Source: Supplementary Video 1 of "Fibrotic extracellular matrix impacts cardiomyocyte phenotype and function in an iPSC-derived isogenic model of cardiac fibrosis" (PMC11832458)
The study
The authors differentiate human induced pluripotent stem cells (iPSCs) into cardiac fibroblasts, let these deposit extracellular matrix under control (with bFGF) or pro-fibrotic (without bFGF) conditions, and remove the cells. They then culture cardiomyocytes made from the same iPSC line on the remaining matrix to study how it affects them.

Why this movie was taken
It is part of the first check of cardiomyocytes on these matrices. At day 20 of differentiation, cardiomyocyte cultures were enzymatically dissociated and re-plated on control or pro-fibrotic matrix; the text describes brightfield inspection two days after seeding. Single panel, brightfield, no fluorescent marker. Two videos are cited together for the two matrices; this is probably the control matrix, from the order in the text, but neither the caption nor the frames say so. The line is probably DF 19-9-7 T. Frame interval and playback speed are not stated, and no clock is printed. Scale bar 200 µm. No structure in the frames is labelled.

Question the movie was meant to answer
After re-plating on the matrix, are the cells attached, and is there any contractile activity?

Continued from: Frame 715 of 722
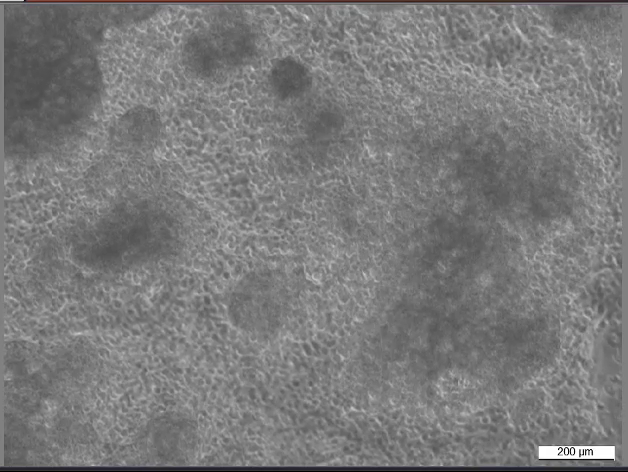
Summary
The iPSC-derived cardiomyocytes form a crowded, nearly continuous layer with dense mounds, ending at a cell-poor strip. In cardiomyocytes generally, an action potential admits calcium, triggers further release from the sarcoplasmic reticulum and lets myosin shorten the sarcomeres. Gap junctions spread excitation, while integrins and cell junctions carry the load.

Here the layer rests most of the time and beats five times, with steep onsets near frames 92, 244, 352, 462 and 686. In each beat the layer around the broad mound is pulled toward it from all sides, by about 5 µm at its base and flank and 7 µm on its inner side, while its core barely moves. Layer among distant mounds shifts about 2 µm almost together with it, and the largest dark mound about 1 µm, a few frames late. Shortening peaks within about four to six frames, and most displacement is gone about ten frames later. The first beat is about 70% as large as the others, which match within about a tenth. Nothing contracts between frames 480 and 680. Without a frame interval, durations in seconds are unknown.

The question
The movie answers both parts. Attachment is well supported: the layer neither peels, drifts nor retracts, and returns after five contractions to within about 1 µm of its starting layout (frames 1 to 715). Firm anchorage to the matrix itself is inferred, because neighbouring cells could also hold them.

Contractile activity is clear, at frames 91–101, 243–259, 351–365, 461–475 and 683–699. It is spontaneous as far as the movie shows, coordinated and wide: over half the field moves more than 2 µm in each of the last four beats. The same converging pattern recurs and reverses, whereas the video's own refreshes, near frames 301 and 601, bring sharper detail without displacement. The companion movie also shows three beats with peak displacements in the same range, so one field of each cannot rank the matrices.

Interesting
The rhythm is irregular: intervals are about 152, 108, 110 and 224 frames, a variation of roughly 36% of the mean if frames are evenly spaced. In beating hiPSC-derived clusters recorded on electrodes it averaged about 3% (PMC6773847). The last interval is near two cycles, so one beat may have been dropped, or the pacemaker may have slowed. The irregularity is certain; the cause is a guess. Longer recordings with voltage and calcium imaging would separate failed conduction from slowed pacemaking.

The thick mounds act as contraction centres and the thinner layer is stretched toward them. More sarcomeres acting together in mounds is the likely reason, but weaker anchorage of the layer would look similar. Traction-force microscopy and troponin staining would tell these apart.

Distant regions relax one to three frames after the broad mound's base, and the largest dark mound later still. The order repeats, so I am fairly sure of it, but it could reflect conduction delay, slow calcium clearance or passive drag. In hiPSC-derived sheets, excitation spread in one direction while contraction started at several sites and relaxation began at the sheet's centre (PMC7511828), so motion alone cannot locate the pacemaker. Calcium imaging at high frame rate, with connexin-43 staining, would settle it.

